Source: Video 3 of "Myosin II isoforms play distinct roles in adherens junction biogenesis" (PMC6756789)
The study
The authors film pairs of MDCK cells (dog kidney epithelial line) meeting on a surface, and test what two myosin II isoforms, NMIIA and NMIIB, do when a new E-cadherin junction forms. In their system, cells are first confined on fibronectin micropatterns 5 µm apart, then released by adding an RGD peptide that makes the surrounding surface adhesive.

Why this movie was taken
It compares three stable lines side by side: control shRNA (Ctrl, left), NMIIA knockdown (middle) and NMIIB knockdown (right); each knockdown reduces its isoform by about 60-70%. All cells express GFP-E-cadherin, the cell-cell adhesion protein, filmed by epifluorescence and shown in inverted grey, so darker means more signal. Other cells may be in view. The printed clock runs from 00:00 to 05:50, apparently hours:minutes; what time zero marks is not stated. Scale bar 10 µm.

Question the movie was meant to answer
Does lowering NMIIA or NMIIB change whether and how two cells make contact, and the length, shape, position and duration of that contact, compared with control?

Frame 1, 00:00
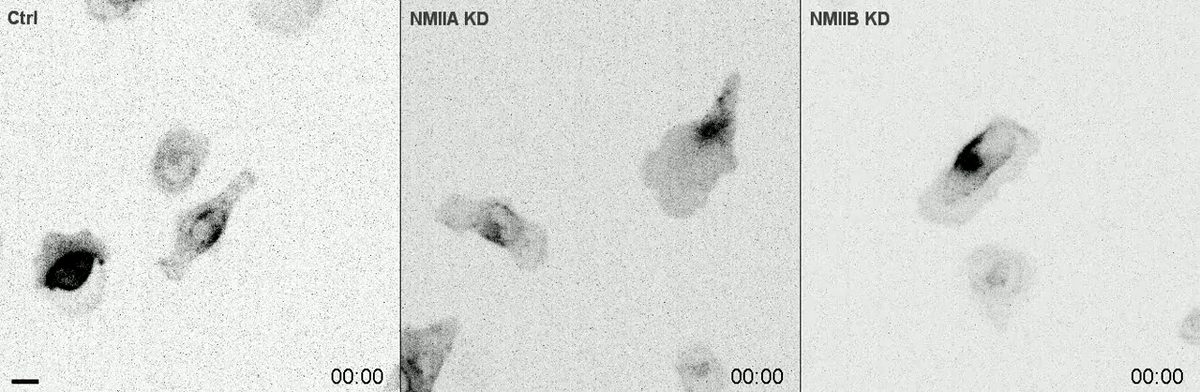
These MDCK cells are epithelial cells caught mostly as singles, before they have built a junction. When two such cells touch, E-cadherin molecules on facing membranes bind each other and cluster. Through catenins they couple to actin, and myosin II pulls on that actin. The same motor also drives lamella retraction, rear contraction and traction on the substrate, so losing an isoform could alter how cells reach each other as well as how the contact holds. The partial knockdowns of NMIIA and NMIIB test which isoform supports which step.

One pair probably touches already: the brightest control cell ends in a ragged, dense E-cadherin edge along a pale, rounded partner. The other cells are separate, with E-cadherin diffuse over the membrane and concentrated near the cell centre, probably in nuclear-adjacent secretory or endosomal pools. The other control cells are compact or spindle-shaped and lie close together. In the NMIIA knockdown, one cell has a broad, thin lamella and a narrow tail with a dense E-cadherin pool at its base, a shape suggesting migration toward its neighbour about 40 µm away. The NMIIB-knockdown cells are nearer, one elongated and one small and faint. Brightness differs between cells within a line, so it probably reflects uneven reporter expression rather than adhesion strength.

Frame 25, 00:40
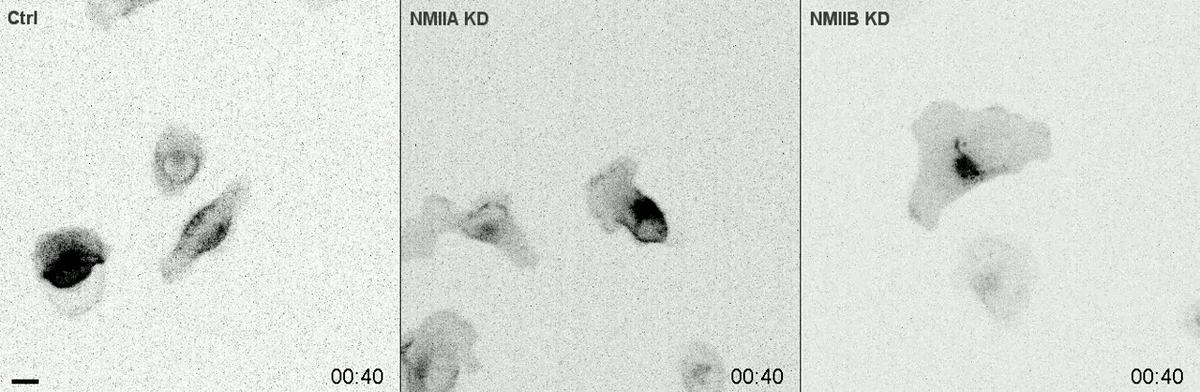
No new junction has clearly formed yet between the single cells; this interval is mostly migration, fastest in the NMIIA knockdown. There, the right-hand cell draws in its tail and broad lamella by 00:10 as its body advances, stays compact, then pushes out a new lamella by 00:40. It moves about 30 µm in 40 minutes and roughly halves the gap to its neighbour. So the knockdown does not block retraction: residual NMIIA or NMIIB probably supplies the force. Its E-cadherin darkens as it contracts, probably because the cell thickens and epifluorescence sums its depth, not because adhesions cluster.

The upper NMIIB-knockdown cell replaces its elongated shape with several competing lamellae, ending broad and lobed, while its faint neighbour stays separate. Control cells barely move, although the spindle-shaped one remodels its ends. The brightest control cell keeps its dense, ragged E-cadherin edge against its pale partner, so that contact holds but is not yet straight.

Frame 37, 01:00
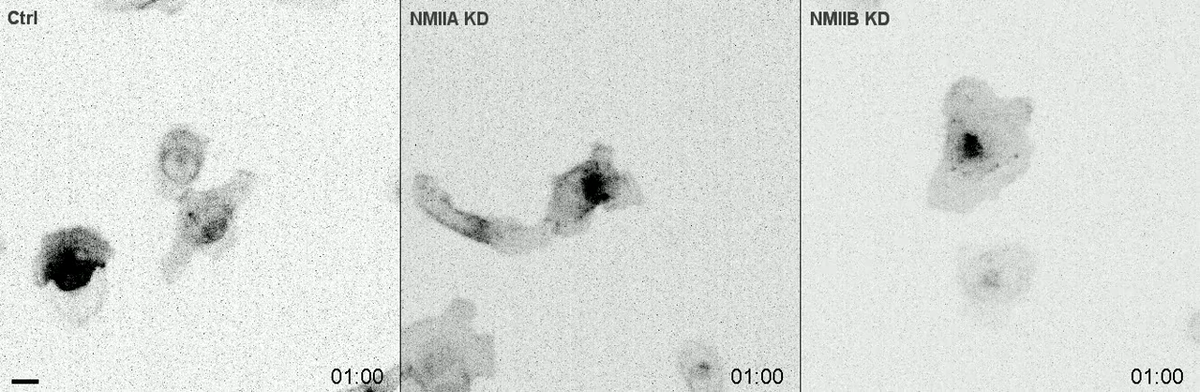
Cells of two lines have now reached their neighbours, in both cases through protrusions rather than body-to-body collision. In the NMIIA knockdown the left cell pushes a lamella toward its neighbour while the right cell swings its body round and sends a process to meet it. They nearly touch at 00:50 and abut by 01:00. The left cell's rear narrows into a long tail, so it probably still pulls against its old adhesions. Initial approach therefore survives reduced NMIIA. The interface carries only faint E-cadherin and perhaps a few small puncta, so if trans-binding has begun, it has not built a dense junction; simple lamellar overlap remains possible.

The control spindle cell broadens and apparently touches its rounded neighbour at a narrow point.

The NMIIB-knockdown cell withdraws its side lamella and extends toward its faint partner, but a gap remains. E-cadherin puncta lie roughly along its former concave edge, probably membrane left behind as the new lamella grew past it.

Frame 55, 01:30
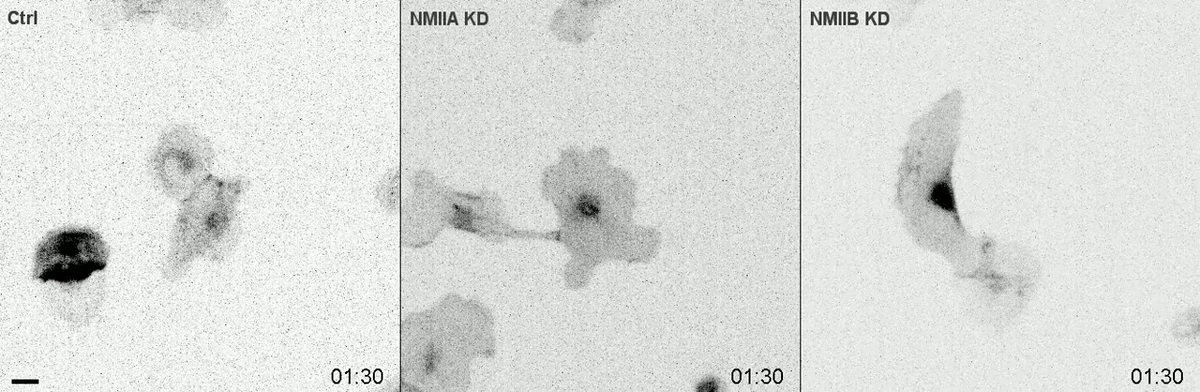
Contact now takes a different form in each line. In the control, the bright cell and its pale partner probably share a real junction: their ragged E-cadherin edge becomes a dense, nearly straight line, as expected if cadherin clusters and actomyosin tension aligns the membrane. The upper control pair stays together, with faint puncta where they meet.

The NMIIA-knockdown contact narrows instead. The left cell rounds up, then spreads a lamella away from its neighbour and drags out a thin process by 01:30. A small E-cadherin focus at its tip suggests adhesion holding against that pull, though membrane crowding could look the same. The neighbour spreads in many lobes.

The NMIIB-knockdown cell retracts one side, becomes a crescent and reaches its faint partner by 01:30, where weak, irregular E-cadherin patches mark the overlap. At 01:10 its E-cadherin also formed a dense line on a free edge, probably folded or thickened membrane, so density alone does not prove a junction.

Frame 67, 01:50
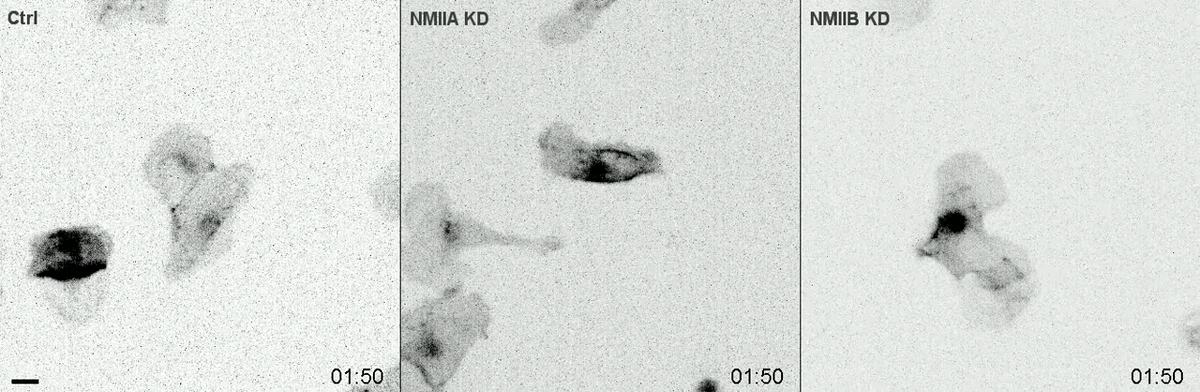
The NMIIA-knockdown contact fails, while contacts in the other two lines persist. By 01:40 the NMIIA-knockdown cells have separated by about 8 µm, and the right cell presents a smooth, concave edge to the gap, as expected of a contracting free margin. By 01:50 it has moved farther off and collapsed into a compact body. Its dense E-cadherin edges face no partner, so they probably reflect thickened or folded membrane. The left cell's body shifts away, yet it sends a thin process with a small bulb at its tip about 12 µm beyond its 01:40 front, so it still protrudes toward the lost partner. Any adhesion at the earlier focus was probably too weak to hold against the pulling, though one pair cannot show that reduced NMIIA caused the failure.

The upper control pair extends its contact from a narrow point to a longer interface, with E-cadherin puncta near both ends, probably where new adhesion meets tension. The brighter control pair keeps its dense junction.

The NMIIB-knockdown cell collapses its far arm, leaving a thin retraction fibre, then spreads a new lamella. It stays against its partner throughout, but E-cadherin there remains patchy and irregular, perhaps marking overlapping membranes.

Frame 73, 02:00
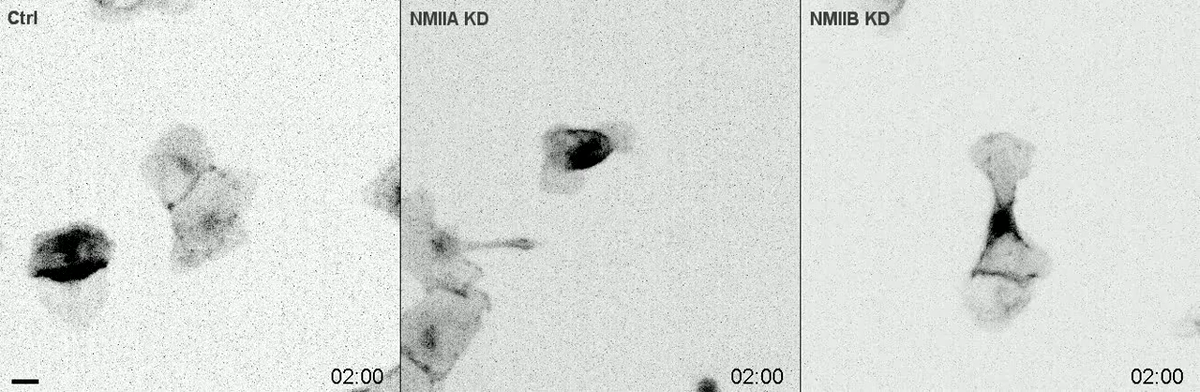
The NMIIB-knockdown pair now organises its contact into a junction. Within ten minutes, the patchy E-cadherin of the overlap gives way to a continuous, slightly wavy line about 24 µm long across the interface, denser at its ends. Probably trans-bound cadherin has clustered while overlapping lamellae withdrew to a shared boundary, so reduced NMIIB does not prevent initial junction assembly. The brighter cell narrows around its dense body and spreads one lamella away from its partner and another against it. The junction persists despite this probable stretching. The dense concave sides of its waist face no partner, so they probably reflect thickened membrane.

The upper control pair also joins its puncta into a thin, nearly straight E-cadherin line of about 22 µm, consistent with cadherin recruitment and tension along the contact.

The separated NMIIA-knockdown cells do not reconnect: the right cell stays compact with small new lamellae, while the left keeps its thin process. The left cell instead meets a lower neighbour, where a short, dense E-cadherin line appears, probably a different contact assembling. That neighbour also has an E-cadherin line with a cell below it, so reduced NMIIA does not block cadherin accumulation everywhere.

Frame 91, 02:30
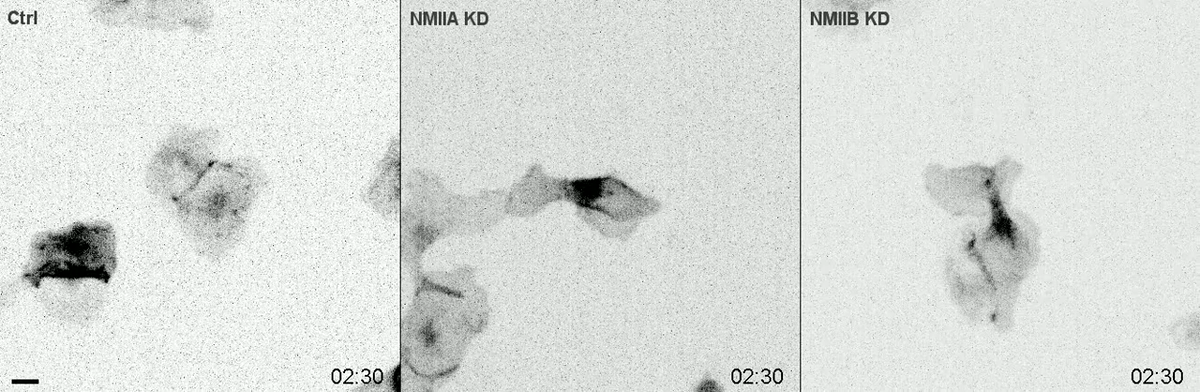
The NMIIA-knockdown cells now make a second attempt at contact. By 02:10 the left cell has withdrawn its thin process; it then spreads a broad lamella while the right cell swings round and extends one back, and the two meet by 02:30. Losing the first contact therefore did not stop protrusion or re-encounter. E-cadherin hardly rises at their interface, so adhesion is young or the lamellae merely overlap. At the left cell's boundary with its lower neighbour, however, a dense E-cadherin line of about 16 µm stands far above the surrounding membrane. The same cell can thus probably concentrate cadherin at one contact and not at another, although folded membrane could add to the line.

The NMIIB-knockdown junction persists but turns from across the pair's axis to nearly along it, kinking on the way. The brighter cell stretches into a thin strand by 02:20, then shortens as its lower lamella spreads beside its partner. Probably the cells slide around each other, and the junction bends because tension along it is low or uneven.

Both control junctions stay in place with little reorientation; the upper one keeps puncta at its ends. A second faint cell arrives beside one end of the brighter junction.

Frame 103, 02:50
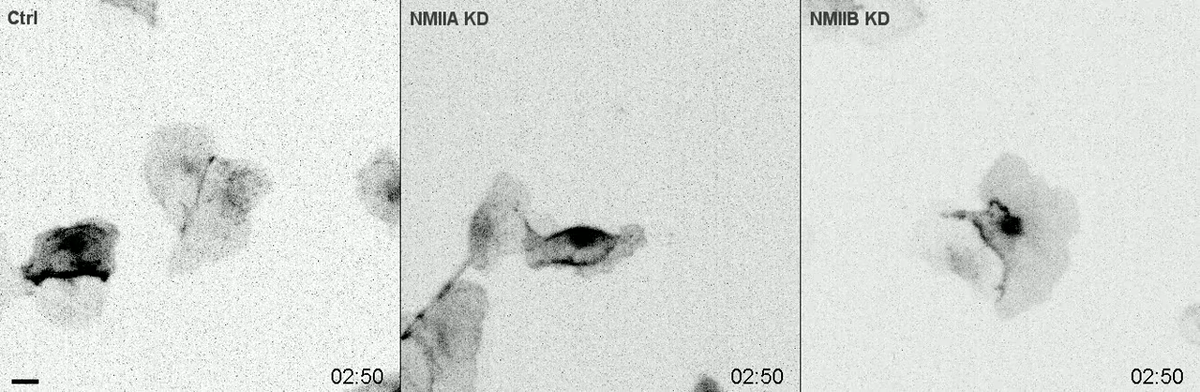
The control and NMIIB-knockdown cells remodel their junctions without losing them, while the NMIIA-knockdown pair fails to hold its second contact. By 02:40 the right NMIIA-knockdown cell has spread away, leaving a thin tether that ends in a dense E-cadherin focus at its neighbour's edge. The focus probably marks a small adhesion resisting the pull, though bunched membrane could look similar. By 02:50 the right cell has contracted into a spindle and its tip again abuts the left cell, which has turned its lamella away and drawn out a long tail. The left cell's dense line with its lower neighbour has also gone by 02:40, leaving puncta at a stalk. By 02:50 puncta line both the tail and the border it crosses between two lower neighbours.

The upper control junction fades and breaks up at 02:40, then re-forms straighter and longer, from about 20 to 30 µm, probably through cadherin recruitment under tension. The second faint cell now touches one end of the brighter junction.

The brighter NMIIB-knockdown cell collapses its upper arm and spreads away from its partner. Their boundary stays E-cadherin-rich but curved and uneven, although the faint partner makes continuous contact uncertain.

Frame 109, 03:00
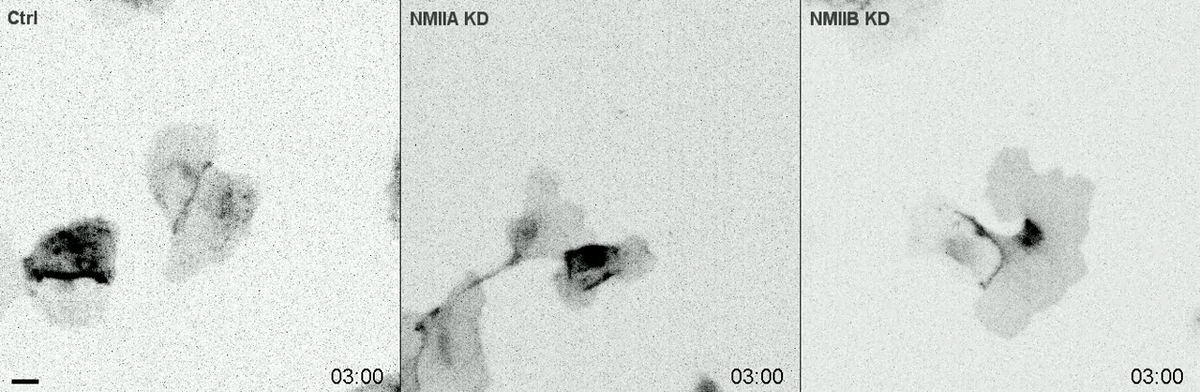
The NMIIA-knockdown pair re-engages, but apparently without building a junction along a broad front. The left cell turns its lamella back toward its neighbour and reaches only the neighbour's upper corner. Meanwhile the right cell shortens from a spindle into a compact block, and its E-cadherin sharpens into dense, straight bands. Most of the band on the facing side lies below the touching point, and new thin lamella spreads beyond both it and the lower band, so these are probably folded or thickened membrane under contraction. The left cell's tail stays taut against its lower neighbours, suggesting that it is still anchored there.

The NMIIB-knockdown boundary holds but bends into a sharp V around the faint partner, its elbow about 11 µm off the straight line between its ends. The brighter cell spreads large lobes away from it, leaving a concave free margin above a narrow bridge to the junction. One limb of the V faces this open notch, so part of it may be free margin or a thin wrapped arm. Uneven pulling through the bridge probably bends the line.

Both control junctions persist at about 30 µm; the upper one becomes slightly wavy, while the brighter one straightens.

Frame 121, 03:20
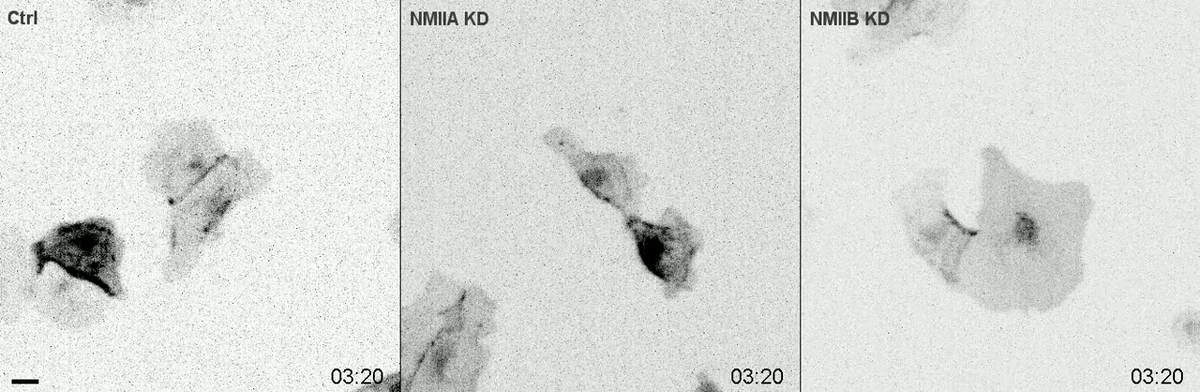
The NMIIA-knockdown pair breaks its outside anchor and pulls into a line, keeping only a narrow bridge. By 03:10 the left cell has released its tail from the lower neighbours and spread a round lamella, with a thin process still reaching its partner. By 03:20 both cells have contracted and spread away from each other. E-cadherin concentrates in the right cell beside the neck, but no line spans a broad interface. Adhesion probably resists the pull only at a point. Where the tail had lain, the lower neighbours keep a jagged E-cadherin line of their own, so they are building a junction that does not depend on that cell.

Both control junctions persist. The upper one stays straight, near 27 µm, as the pair rotates; the brighter one tilts and bows, suggesting unequal forces across it.

The NMIIB-knockdown cell spreads into a broad fan, while dense E-cadherin shrinks to a short upper segment and a fainter lower boundary. The upper segment still faces open substrate on one side, so it may be partly free margin. The lower boundary edges a strip darker than either cell's lamella, as expected where the two sheets overlap. The aligned junction is therefore probably short.

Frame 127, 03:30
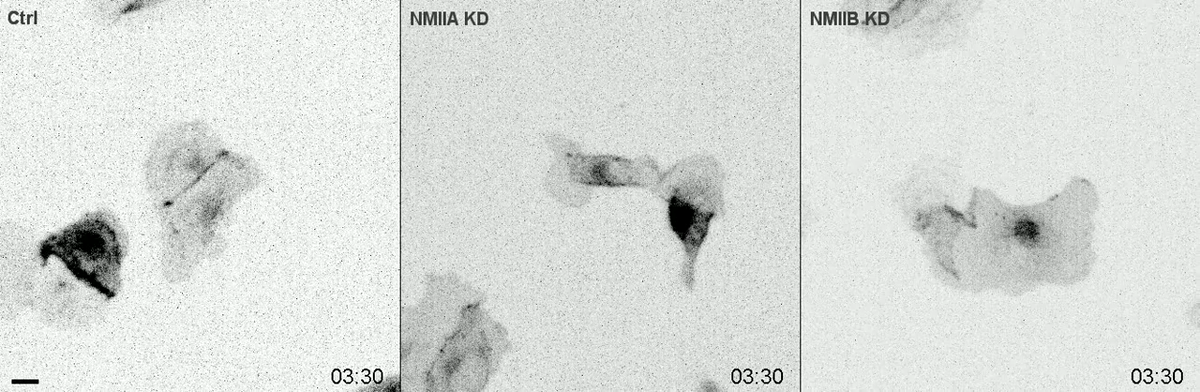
The NMIIA-knockdown cells re-engage through lamellae, but still do not concentrate E-cadherin where they meet. The right cell turns its spreading upward into a broad fan and draws out a tail on the opposite side, while the left cell swings round and extends a front to the fan's edge. The narrow neck becomes a slightly wider contact marked only by a faint edge. The dense E-cadherin beside the old neck no longer sits at the contact, so it was probably crowded membrane rather than stable adhesion. The left cell's dense, straight sides face no partner, suggesting contracting free margins.

Both control junctions persist near 30 µm; the brighter one loses its bow and straightens, consistent with tension along it.

The NMIIB-knockdown cell withdraws its upper arm, leaving a concave margin, and spreads a small lobe beside the dense upper segment. The boundary becomes a short zigzag. Part of that segment now appears to lie between the two cells, so it may be junction after all, though poorly straightened.

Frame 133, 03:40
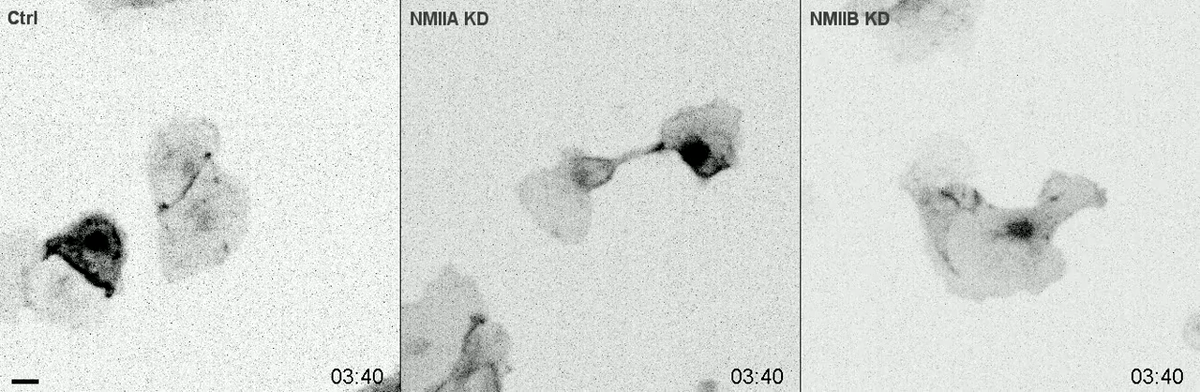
The NMIIA-knockdown cells pull apart again, but this time a tether of nearly 20 µm keeps them linked. The left cell spreads a broad lamella away from its partner, while the right cell withdraws its tail and fans out on its far side, so the lamellar contact collapses to a thread. A dense E-cadherin focus where the thread meets the right cell probably marks a small adhesion bearing this pull, though bunched membrane could look similar. These cells thus protrude and retract well, but have not converted repeated touches into a broad junction. Their lower neighbours do form a thicker, more continuous E-cadherin line, so the partial knockdown does not abolish cadherin accumulation at contacts.

Both control junctions persist. The upper one bows and shortens slightly as the lower cell spreads, keeping puncta at its ends, which suggests uneven load.

The NMIIB-knockdown cell narrows its far side into an arm. Its upper boundary breaks into short, irregular E-cadherin strands while the faint lower boundary remains, probably because tension does not align the contact.

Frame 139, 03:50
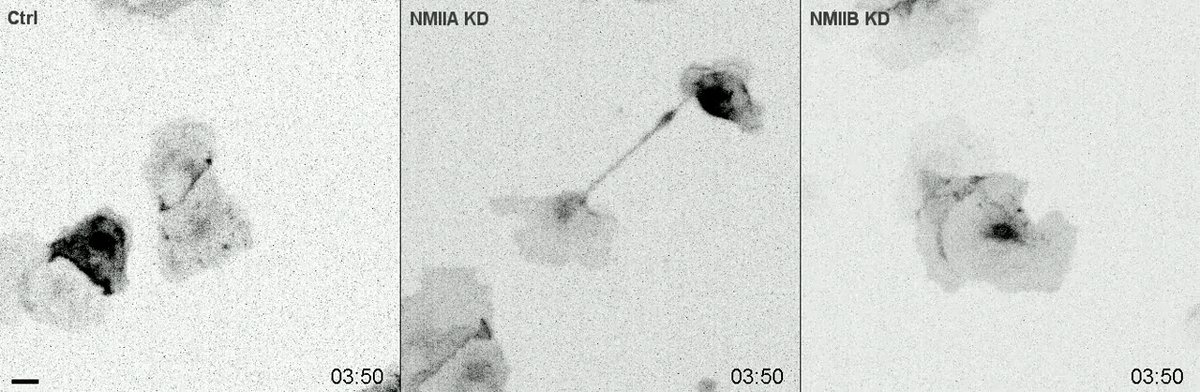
The NMIIA-knockdown cells keep pulling apart, and their tether stretches to about 55 µm without breaking. Both bodies move away, the right cell contracting into a compact shape and the left spreading a thin lamella, while the thread becomes thin and straight, as expected under tension. A spindle-shaped E-cadherin swelling now lies along the thread about 12 µm from the right cell, and is probably the focus that sat at that cell's edge. It may be a small adhesion joining a long process from the left cell to a short one drawn from the right, although a membrane swelling could look alike. Meanwhile the lower neighbours straighten and extend their E-cadherin line, so a linear junction can form in this line.

Both control junctions persist; the upper straightens slightly while the brighter bows.

The NMIIB-knockdown cell collapses its far arm and spreads into its former concave margin. Its upper E-cadherin strands lengthen beside the partner but stay irregular, so contact holds without aligning.

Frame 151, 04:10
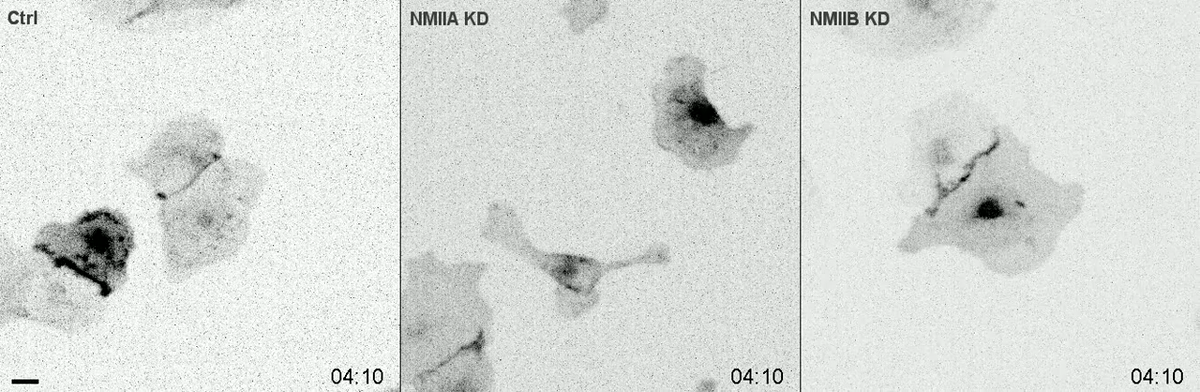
The NMIIA-knockdown pair loses its last link: the tether is gone by 04:00, so its presumed point adhesion did not survive. Release could have come from cadherin unbinding or from rupture of the process itself. The right cell first stays compact, then spreads a broad lamella back toward the gap, while the left cell breaks its single lamella into lobes and draws out two long arms with spread tips. Such competing fronts suggest that reduced NMIIA weakens coordination of protrusion and retraction, though one cell cannot prove it. The lower neighbours keep their E-cadherin line.

The NMIIB-knockdown pair instead merges its irregular strands into one continuous, dense, jagged E-cadherin line almost 40 µm long by 04:10, as the faint lower boundary disappears. Probably lamellar overlap cleared and cadherin gathered at one interface. This weakens my earlier reading that tension cannot align this contact; it aligns coarsely but stays ragged.

Both control junctions persist; the brighter pair's lengthens as its bright cell spreads sideways.

